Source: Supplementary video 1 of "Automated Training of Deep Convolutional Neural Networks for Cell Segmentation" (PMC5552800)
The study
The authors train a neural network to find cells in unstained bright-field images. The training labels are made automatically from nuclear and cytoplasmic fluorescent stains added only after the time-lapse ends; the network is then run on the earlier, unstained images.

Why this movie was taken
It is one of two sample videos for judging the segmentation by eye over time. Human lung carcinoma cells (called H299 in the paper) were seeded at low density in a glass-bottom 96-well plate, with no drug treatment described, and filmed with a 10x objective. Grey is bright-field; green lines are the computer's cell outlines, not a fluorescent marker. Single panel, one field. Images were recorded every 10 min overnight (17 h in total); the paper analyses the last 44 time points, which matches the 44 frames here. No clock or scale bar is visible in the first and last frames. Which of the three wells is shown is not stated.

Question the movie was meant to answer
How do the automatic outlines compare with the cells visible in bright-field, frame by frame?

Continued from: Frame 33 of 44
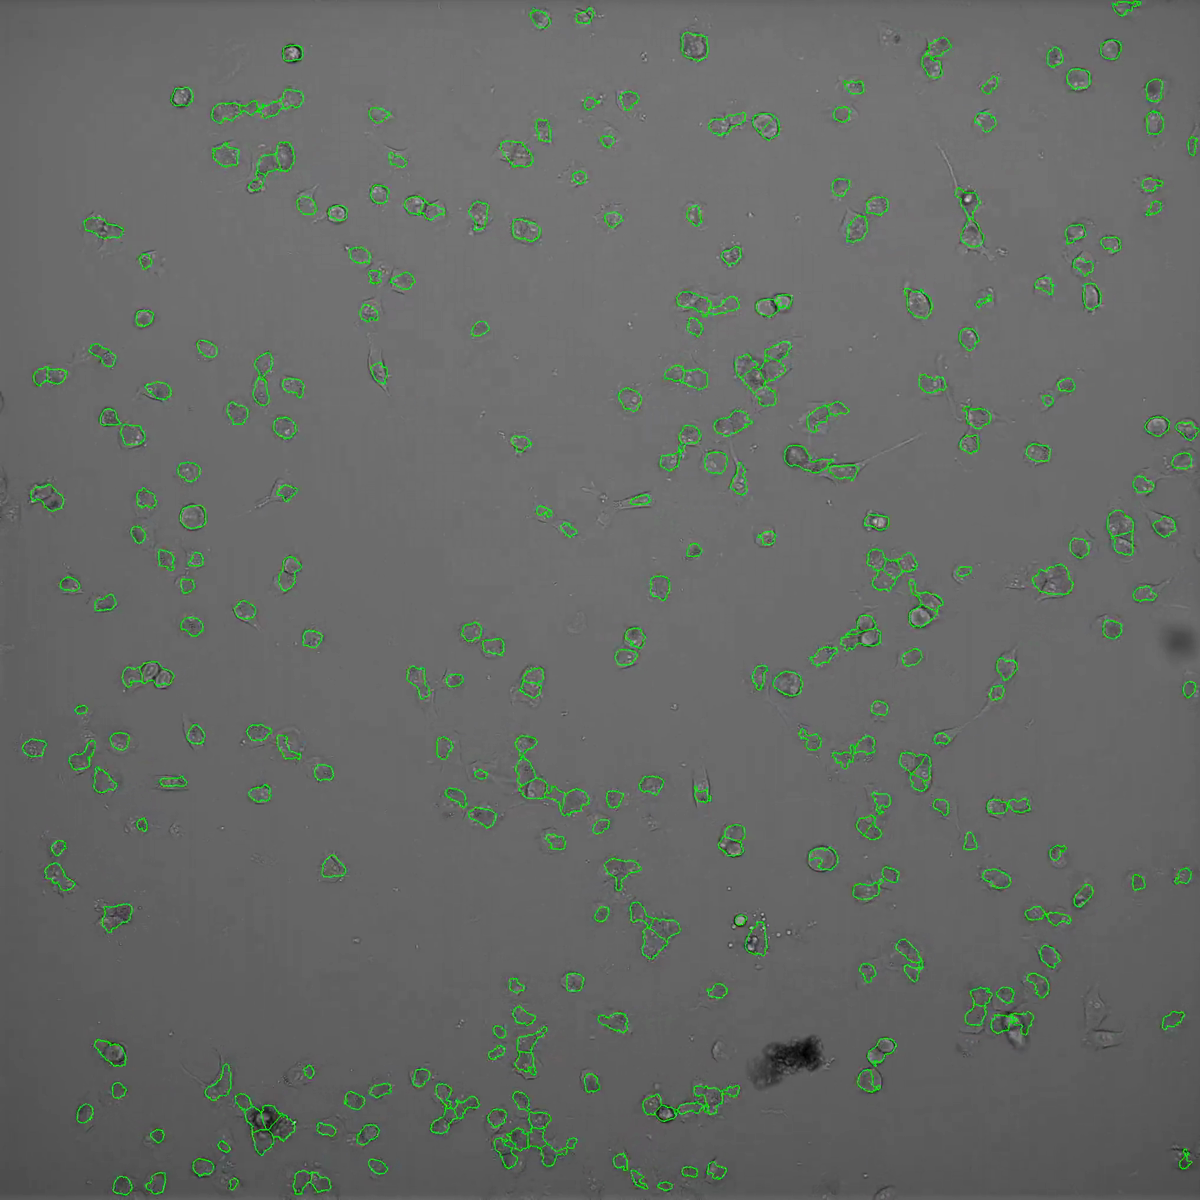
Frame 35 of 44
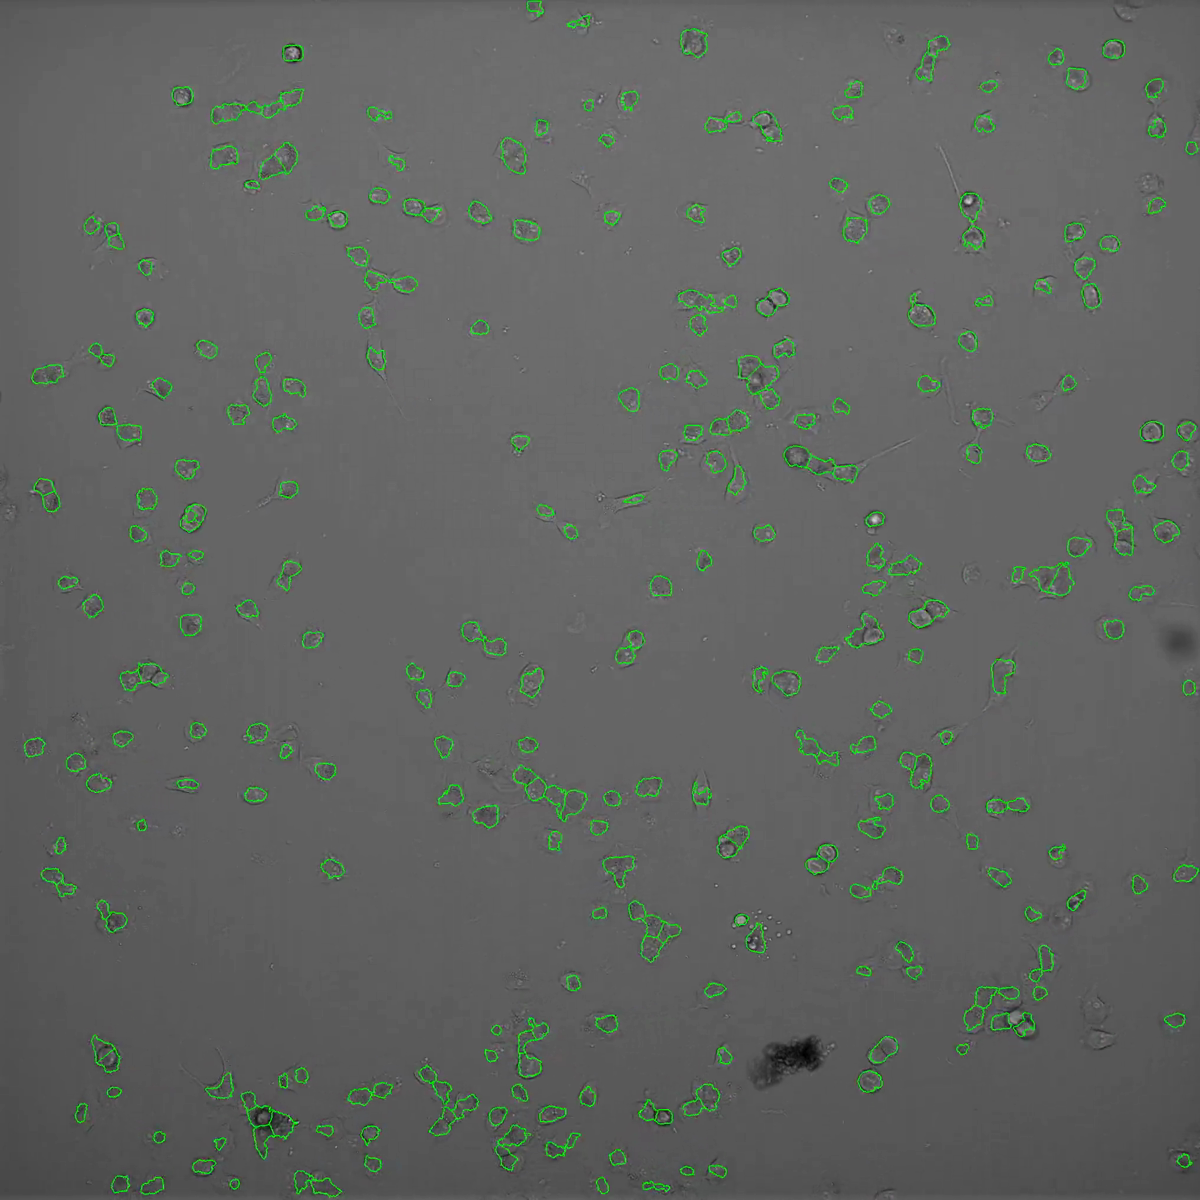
Three more cells pass through division in these 20 minutes. The clearest is the large smooth disc above and right of the apoptotic remnant: it is still single after ten minutes, then becomes two compact, touching bodies in the next ten. This confirms that its earlier rounding was mitotic. Spindle elongation and actomyosin constriction probably made the split, and neither daughter has respread. A disc near the top, just right of centre, becomes two-lobed within ten minutes, and a round far-left cell near mid-height does so by the end. Both are probably in cytokinesis, though separate daughters are less clear.

The strand between the tapered daughters can no longer be followed across its middle. If it was a midbody bridge, abscission came roughly two hours after the split.

Right of centre, the small bright-centred cell is round again, one more swing in a shape change seen since the start, in the same place and without fragmenting. That argues against a fresh death.

The apoptotic remnant and its round piece stay on the glass, with no visible engulfment. The oval cell's companion persists as a distinct round body, further support for a second rounded cell.

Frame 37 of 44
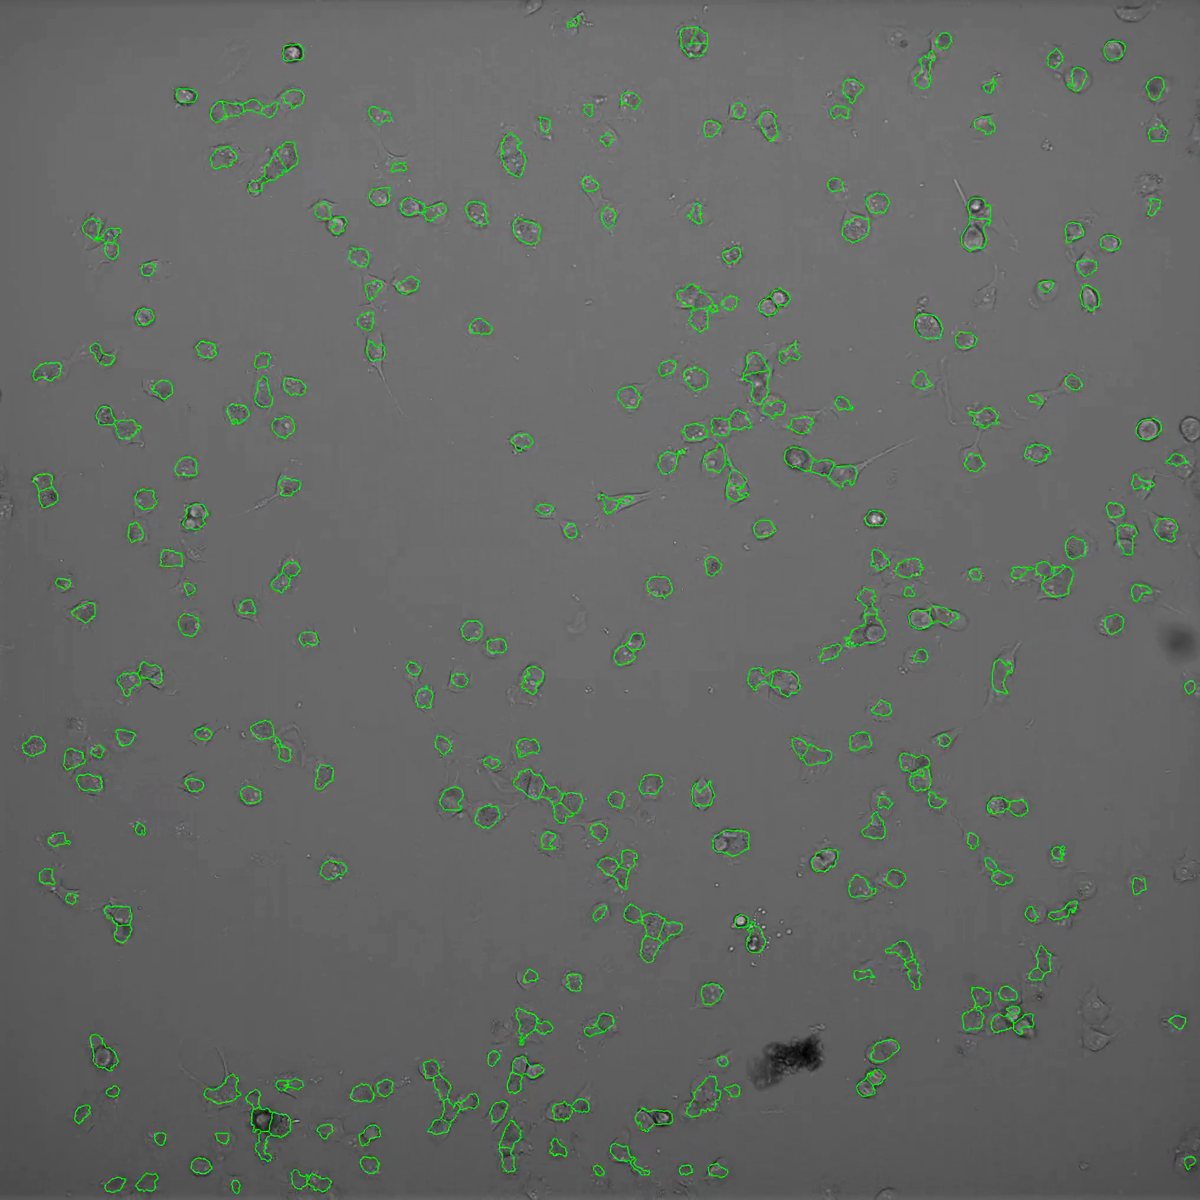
The cell just below and right of the debris completes division: it is still a single disc after ten minutes, then two compact, touching bodies in the next ten, as rapid spindle elongation and actomyosin constriction would produce. At the right edge, above mid-height, an attached cell becomes a large smooth disc within ten minutes and loses its outline; it is probably rounding for mitosis.

The pair above and right of the apoptotic remnant stays in close contact, and one outline now covers both, a merging error. The two-lobed cell near the top, right of centre, looks flatter, consistent with respreading, but separate daughters remain unresolved.

In the upper right, a cell pulls in part of its long process, mostly in the last ten minutes. Its tip draws toward the body, so a distant adhesion has probably let go.

The small sphere right of centre remains bright-centred and unfragmented. The oval cell's companion now lies against its broader body under one outline; overlap or early engulfment is possible.

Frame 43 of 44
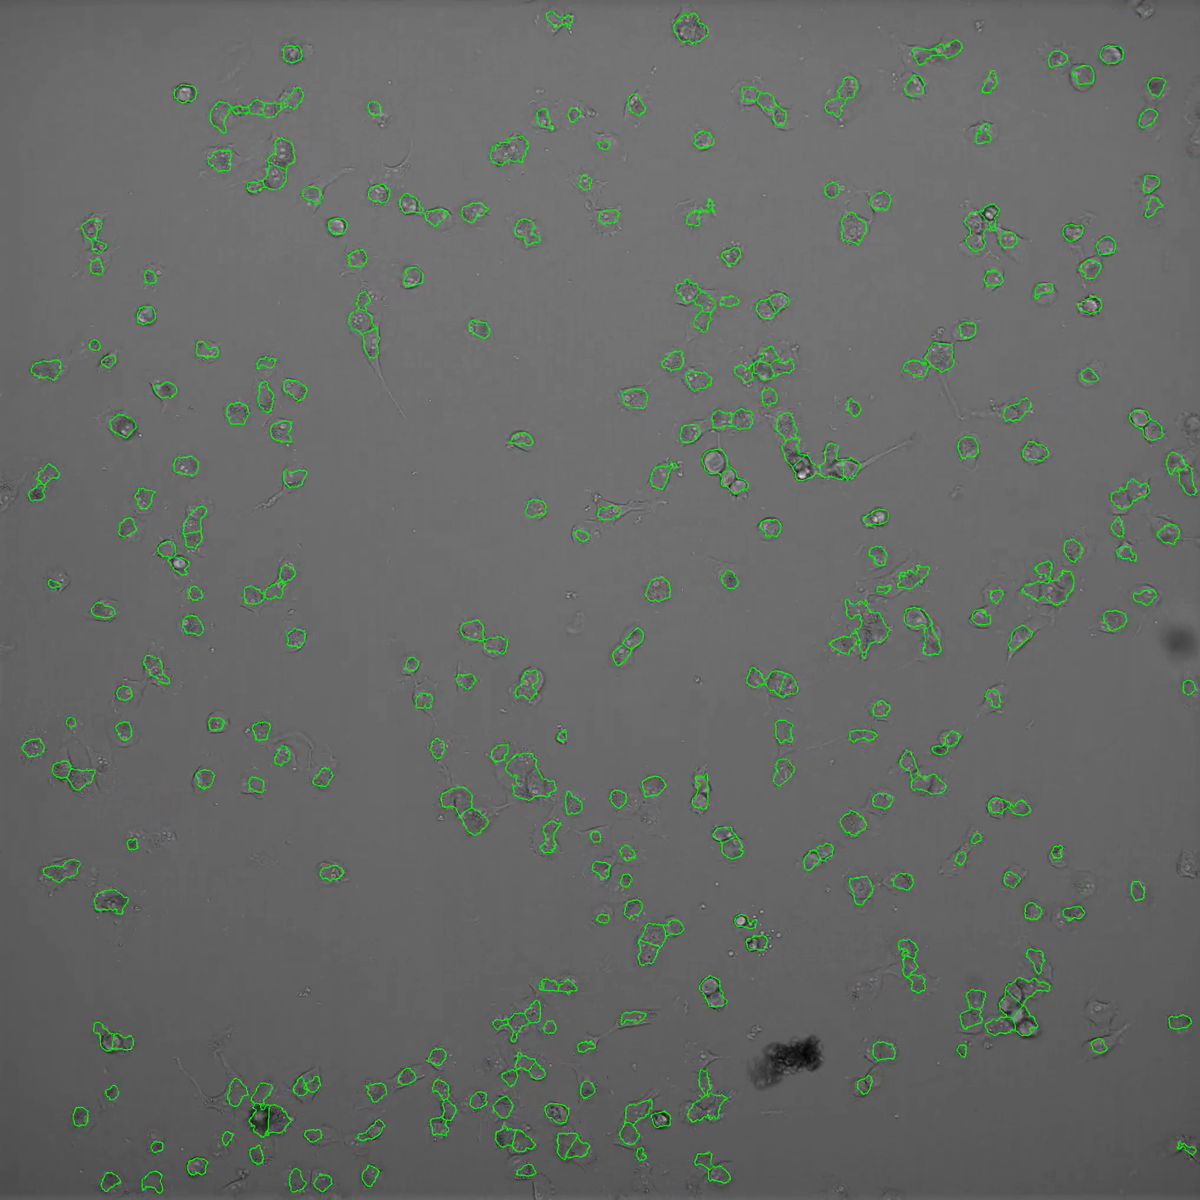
Cells are still entering and finishing mitosis while earlier daughters return to the spread state. Three divisions can be followed from start to end. Above and left of the apoptotic remnant, an attached ragged cell rounds up over about 30 minutes, then stretches into two touching bodies in the next ten. Just above and left of the debris, another cell swells into a smooth disc, stays single for about 20 minutes, then becomes two within ten. In a chain just above and right of centre, a disc shows a clear straight band for about 20 minutes and then splits across it; the band was almost certainly its metaphase plate. The cell above it in the chain rounds and shows a similar band but is still single. Slow rounding followed by a fast split fits spindle assembly before rapid anaphase and actomyosin constriction. A disc near the right edge is also now a pair.

The far-left two-lobed cell at mid-height is now flatter, supporting its division. In the upper right, the remaining long process has been withdrawn.

The apoptotic remnant and its round piece persist. The oval cell and its companion remain two unequal bodies, weakening my engulfment suggestion; overlap is likelier.

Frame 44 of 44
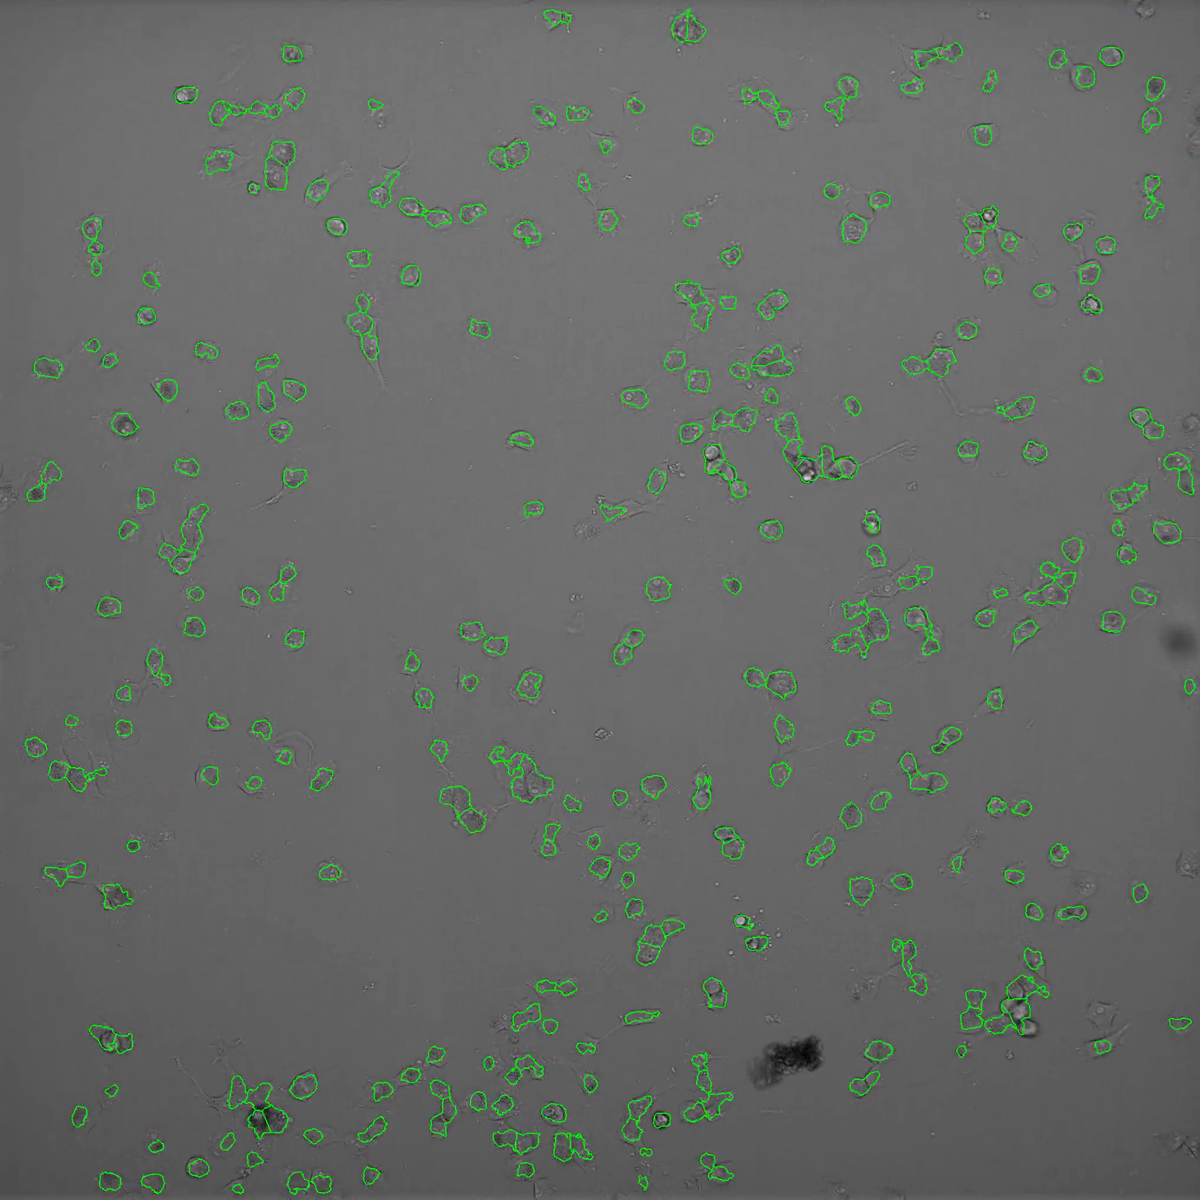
The culture ends as it ran: most cells are crawling slowly, with division and death side by side. In the chain just above and right of centre, the smooth round cell that had shown a metaphase-like band splits within these last ten minutes: a small bright sphere now sits above a second body, on either side of where the band lay. Its neighbours from the previous division are beginning to flatten. Above and left of the apoptotic remnant, the newest daughters remain pressed together and compact, so respreading is slower than the split that made them.

The apoptotic remnant and its refractile piece persist among their beads without visible engulfment. In culture, without phagocytes, such remnants often linger. The oval cell and its companion still show two unequal parts. The tailed cell still holds its distant tip.

Outlines keep changing without matching biology: a broad cell above and right of the remnant loses its midline while staying one body, and the large cell at the top gains one without a convincing furrow. The outlines locate compact cells well, but thin lamellae, borders between touching cells and division timing still need bright-field confirmation.

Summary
These lung carcinoma cells grow as a sparse, weakly cohesive, unsynchronised population. Over 7 h 10 min most crawled slowly, extending thin lamellae and probably moving their bodies forward by adhesion turnover and myosin contraction. A tailed cell right of centre shows how firmly a rear adhesion can hold: its body first moved away from the tail tip to touch a neighbour, then came back and left the neighbour, while the tip kept its place to the end. Other cells did pull their tails in, one of them (about 2 h 50 min) just before it rounded and divided.

Cells rounded, split and respread throughout. The first convincing cytokinesis came at about 50 min. By 1 h 10 min a disc with a metaphase-like band had become two cells on either side of it, and the same sequence was seen again in the last 50 minutes. Further clear divisions came near 1 h 50 min, 3 h 30 min, 5 h 40 min and 6 h 50 min. The rounded phase varied from about 20 min to about 100 min before division, while the split was often visible within ten; respreading took longer.

One cell, round and smooth from the start, began to bleb at 2 h 10 to 2 h 20 min, shed beads and fragmented from about 4 h, most likely by apoptosis; its remnant persisted.

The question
The movie answers this partly. The outlines find most compact cell bodies, single or loosely paired (frames 1, 18), and sometimes separate new daughters well (top-centre pair, frame 8). They usually leave out thin lamellae and long processes. Consistency over time is weaker: flat cells lose outlines while still attached (frames 7, 12, 18), and neighbours merge and split without biological cause (frames 10, 11, 17). Internal lines can appear in undivided cells (frames 6, 8, 43). Debris and an apoptotic fragment are outlined as objects (frames 1, 27). Without hand-drawn boundaries or the final stains, accuracy cannot be measured, and borders inside clumps cannot be checked.

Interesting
Long rounding, two outcomes. The apoptotic cell stayed round and smooth for over two hours, then blebbed for well over an hour before breaking up. A disc above centre stayed round for about 100 min and divided (frames 22 to 33). The first could have died in mitotic arrest, or been poorly attached (anoikis); the cause is uncertain. Live H2B imaging with a caspase-3/7 reporter would show whether its chromosomes were condensed before death.

Small bright cells that never move. A refractile cell in the upper left and a bright-centred one right of centre hold the same places in all 44 frames without dividing. The second swings repeatedly between round and elongated, so it is probably still contractile; both may be weakly spread, quiescent or slowly dying. The persistence is clear, the cause unknown. Viability dye and a FUCCI cell-cycle reporter would separate these.

Unequal paired cells. Three neighbours crowded together (frames 8 to 17), and from frame 26 to 44 an oval body and a round companion turned there as a unit. Overlap is likelier than engulfment, though entosis, which can occur between adherent cancer cells (PMC5505699), is possible; confidence is low. Confocal imaging with membrane and lysosome markers would test it.

